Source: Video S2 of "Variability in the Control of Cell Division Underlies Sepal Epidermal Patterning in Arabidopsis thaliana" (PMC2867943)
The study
The mature outer epidermis of the sepal (the green, leaf-like outermost floral organ) contains cells of very different sizes, from giant to small. The authors image living sepals, track individual cells and their progeny, and build computational models to ask how this mixture of sizes arises.

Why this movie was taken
It is one of the wild type recordings, used to follow lineages and to measure cell areas over time. One young sepal primordium was imaged by confocal microscopy every 6 h for 72 h (13 frames); frames are snapshots of 3D volume renderings, with neighbouring flowers cropped away. Gold shows both epidermal nuclei (pATML1::H2B-mYFP) and epidermal plasma membranes (pATML1::mCitrine-RCI2A). Green is probably propidium iodide cell wall stain, as in related movies, but the caption does not say so. Coloured dots were added by hand: a cell and all its progeny share one colour. White outlines mark daughter nuclei of a division. Single panel; no printed clock or scale bar.

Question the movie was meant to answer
How do individual epidermal cells and their nuclei behave as the sepal grows, and how do lineages compare with one another?

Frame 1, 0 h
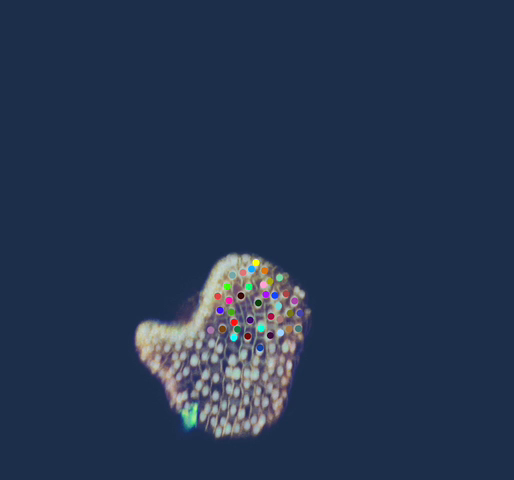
A sepal primordium is growing out from a young flower bud, covered by one epidermal layer whose cells are glued together by shared walls. They cannot migrate or slide past each other, so neighbours stay neighbours, and differences in size must come from how much each cell grows and whether and when it divides. The ATML1 promoter drives both reporters in the epidermis, H2B-mYFP on chromatin and mCitrine-RCI2A on the plasma membrane, so each nucleus can be matched to its cell.

In other Arabidopsis tissues, a cell can keep dividing, or leave mitosis and endoreduplicate, copying its DNA without splitting; its nucleus and the cell then usually enlarge. Following lineages can show which route each cell takes and when, though nuclear size is only an indirect guide to ploidy.

At the start, the tracked sepal cells are small and closely packed, and each carries a single dot marking it as a founder. Nuclei sit close together and differ only modestly in size, with no obvious giant cell, although the dots hide many of them. The undotted epidermis toward the base already runs in longitudinal files, probably reflecting earlier oriented growth and division. One still image cannot show which founders are still cycling.

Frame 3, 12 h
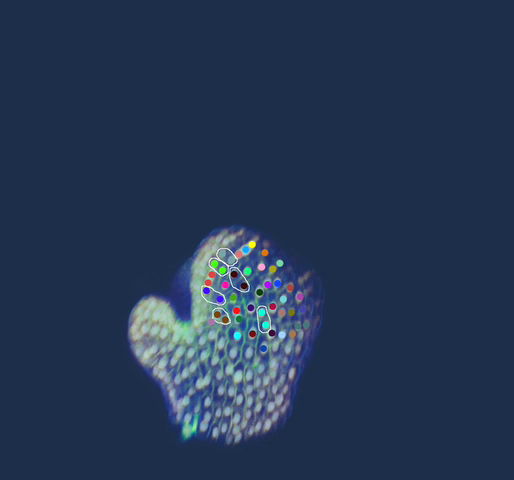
The founders are starting to fall out of step: some complete a cell cycle while neighbours only grow. Two lineages had divided by 6 h, one on each flank, and six more by 12 h, so 8 of just under 40 tracked founders have divided, none twice. Most of these lie on the flank facing the cleft beside the neighbouring lobe, yet undivided cells sit among them. This fits uneven cycle timing, perhaps with a regional bias, though eight divisions are too few to be sure.

Sister nuclei lie along, across or oblique to the long axis, so division planes vary. Meanwhile the tracked patch has lengthened by roughly a fifth but widened by only about a tenth, so growth runs mainly along the sepal, and undivided cells have moved apart along with it, so growth continues without mitosis. Division splits a mother's area between two daughters; a neighbour that delays keeps all of its own. Undivided cells may simply be in longer cycles, so endoreduplication cannot be inferred yet.

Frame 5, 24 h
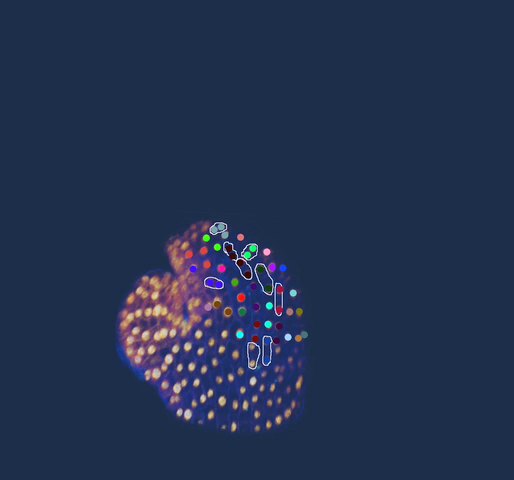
Lineages now diverge in cell number because some cells begin a second cycle while others have yet to finish a first. About nine more founders divided, bringing the total to roughly 17, and four lineages on the cleft-facing flank divided again. This supports the regional bias suggested earlier, though the far flank is turning out of view.

Sisters are not synchronised either. Both daughters of one 12 h division split by 24 h, giving four cells, whereas in the other three lineages only one daughter did so. Repeat divisions therefore come roughly 12 h after the first, give or take 6 h. An undivided founder among these fast lineages shows that position alone does not set timing.

Along the middle, sisters mostly lie lengthwise, so new walls extend the files; planes vary more near the tip. Undivided neighbours there keep moving apart, so growth continues without mitosis. Some may have begun endoreduplicating, but the altered rendering prevents comparing nuclear sizes with 12 h.

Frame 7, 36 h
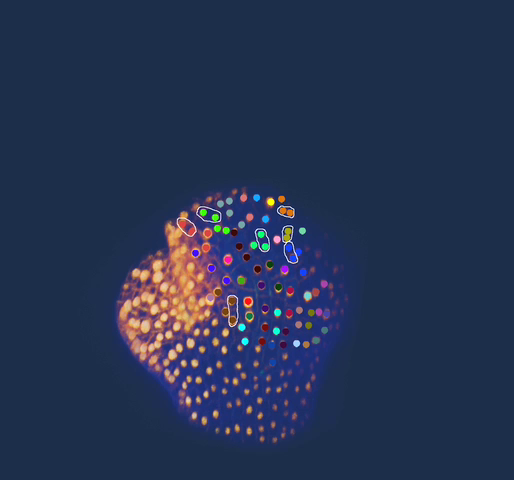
Fast lineages keep cycling while scattered neighbours hold back. Several founders have now produced four cells, and slower sisters are catching up: in several lineages one daughter divided by 24 or 30 h and the other only 6 to 12 h later. No lineage clearly exceeds four, and the first to reach that number at 24 h has not divided since.

By 36 h most new divisions lie toward the tip, including the far side that has turned into view. So the cleft side was ahead rather than uniquely active. Its lead in first divisions at 12 h was real, since both flanks were then in view, but its lead in second divisions at 24 h may partly have reflected a hidden far flank. Cells near the tip also separate more than those lower down, though the tilt may exaggerate this.

At least five founders through the middle remain single after 36 h, beside lineages of two to four cells. Some of their nuclei extend beyond their dots, so they may be endoreduplicating, but some divided cells show similar rims. A long cell cycle remains possible; continued enlargement without division would favour endoreduplication.

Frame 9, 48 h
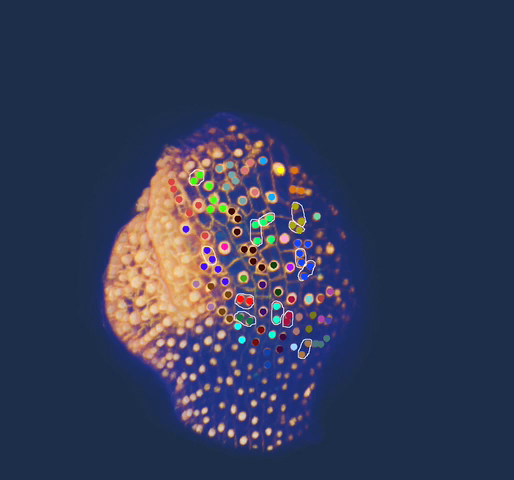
Fast lineages have moved past four cells while some slow founders finally enter mitosis, so the two groups draw further apart without being two fixed classes. In one lineage near the middle, three of four cells divided by 42 h, giving seven; several lineages toward the tip and cleft now have about six. The pause at four was therefore not a general limit.

Divisions at 42 h lay mostly in the upper patch; by 48 h they also include the middle and lower tracked cells. Two adjacent middle founders, single at 42 h with nuclei extending beyond their dots, divided by 48 h. Delay and a prominent nucleus can thus precede mitosis, perhaps in a long G2, so neither alone shows endoreduplication.

Other founders remain single among these lineages. One beside the cleft and one near the tip have nuclei wider than those of freshly divided neighbours, making them stronger endoreduplication candidates, though the brighter rendering exaggerates apparent size.

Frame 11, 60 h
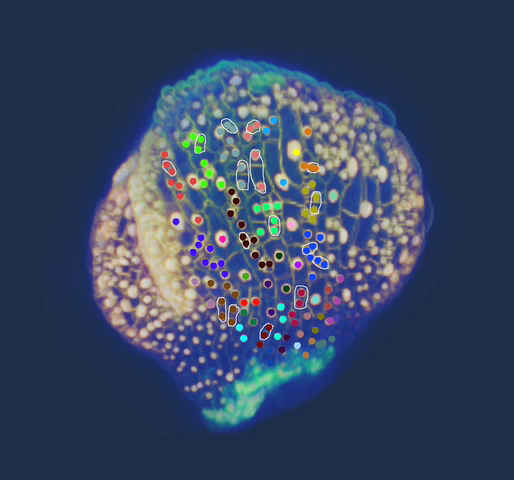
The sepal now contains two kinds of growing cell side by side, those that keep dividing and those that enlarge without dividing. New sister pairs appear from the tip to the lower tracked cells. The largest lineage reaches ten cells and another nine, while at least six founders remain single after 60 h.

The single founder near the tip now fills a long cell, and its enlarged, elongated nucleus dwarfs its neighbours' nuclei. Because the rendering is less glaring than at 48 h, brightness is unlikely to explain this. This cell has probably endoreduplicated, though DNA content is not measured. On the newly visible far flank, similar large nuclei lie among clusters of small ones.

Sisters can diverge too. In the neighbouring lineage, one daughter divided by 54 h while the other stayed undivided with a large nucleus. Probably it left mitosis a cycle later than the giant founder, ending up smaller. A nearby cell with a prominent nucleus nevertheless divided by 60 h, so a large nucleus still does not rule out mitosis.

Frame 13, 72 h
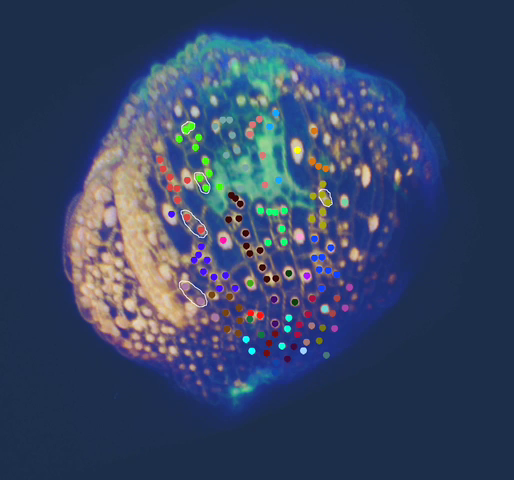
Division and growth now slow together. About 16 sister pairs were outlined at 60 h, but only five at 66 h and five at 72 h, and tracked lineages move apart by only about 6% over these 12 h, against 14 to 23% in each earlier 12 h interval. Many cells may be slowing or leaving the cycle; stress from imaging, or a change of view, could contribute. The largest lineage still reaches twelve cells, and eight founders in view remain single.

Near the cleft, one cell undivided since its founder's first division has relatives numbering nine; its nucleus is longer than at 60 h, as is that of an undivided cell in the next lineage tipward. Both have probably endoreduplicated, as large elongated nuclei indicate in other sepals (PMC5333958). The first nucleus now roughly matches the giant founder's and exceeds those of several cells that never divided, so early exit alone does not set size. Yet another cell of the neighbouring lineage, prominent in nucleus at 60 h, divided by 72 h, so commitment is clear only in retrospect.

Stain now floods cells toward the tip, where nuclei are hard to see. If it is propidium iodide, some may be damaged, so missing divisions there mean little, but the drop had already appeared at 66 h, before this flooding.

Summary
The sepal epidermis is a sheet of cells fixed in place by shared walls, so cell size depends on growth and on the timing of division. At 0 h just under 40 tracked founders are small and look broadly alike. By 12 h eight have divided, and by 24 h about 17, four of these lineages having divided again. Sisters also lose step with each other. Lineages reach four cells by 36 h, seven by 48 h, ten by 60 h and twelve by 72 h, while eight founders still in view have not divided at all.

Growth continues with or without mitosis: dividing lineages partition their area, whereas undivided cells keep theirs. By 60 h the single founder near the tip fills a long cell with a greatly enlarged nucleus. Some daughters stop dividing later and also gain large nuclei. The likely cause is endoreduplication; in other sepals, large elongated nuclei mark such cells (PMC5333958). Outlined divisions fall from about 16 at 60 h to five at 66 and 72 h. Growth slows too: tracked lineages spread apart by only about 6% in the last 12 h, against 14 to 23% in earlier intervals. Flooding stain hides some nuclei only at 72 h, so it does not explain the earlier drop.

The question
The movie answers this partly. It clearly shows that neighbouring lineages with similar-looking founders behave very differently: compare 0 h with 60 and 72 h, when single cells sit beside lineages of nine to twelve. It supports the view that cells leave mitosis at different times and that some then enlarge. It supports less well the idea that earlier exit always gives a larger cell. The founder near the tip fits, but a cell near the cleft that divided once ends with a nucleus as large, and some founders that never divided keep small nuclei, so growth or later endocycles must also differ. Variable cycle length is visible from 12 h onward. The frames cannot show that exit is random, since one sepal could also reflect hidden cues. Nor do they measure ploidy or cell area, and delayed founders that divided by 48 h show that exit is recognised only afterwards.

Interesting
First, undivided founders lie scattered, mostly separated by dividing lineages. Neighbours might inhibit each other, or chance alone might space them. Later work comparing sepals with randomised tissues favours chance: giant cells often touch, with no strong lateral inhibition, and become clustered as cells around them divide (PMC12599956). One sepal with so few cells cannot test this itself.

Second, several lower lineages have only two cells at 72 h, yet their nuclei remain small and close together. Over 72 h the lower half of the patch spread about a third as much in projected area as the half nearer the tip. Few divisions there seem to go with slow growth, so failing to divide may enlarge a cell only where growth is fast. Early sepal growth is known to be fastest near the tip and later shifts toward the base (PMC9931181), so these cells may simply be behind. I am moderately confident, though curvature foreshortens this region. Surface-corrected growth maps with cell-cycle reporters would test it.

Third, some cells with prominent nuclei still divide, including one near the cleft by 72 h. They may be in a long G2, the phase in which later work places the choice between dividing and endoreduplicating (PMC5333958), or may occasionally divide after endoreduplicating, which another recording in this study reports as a rare exception. The divisions are clear, their cause is not. Quantifying H2B signal through time, calibrated against DNA content and combined with S-phase and G2 reporters, could separate these.

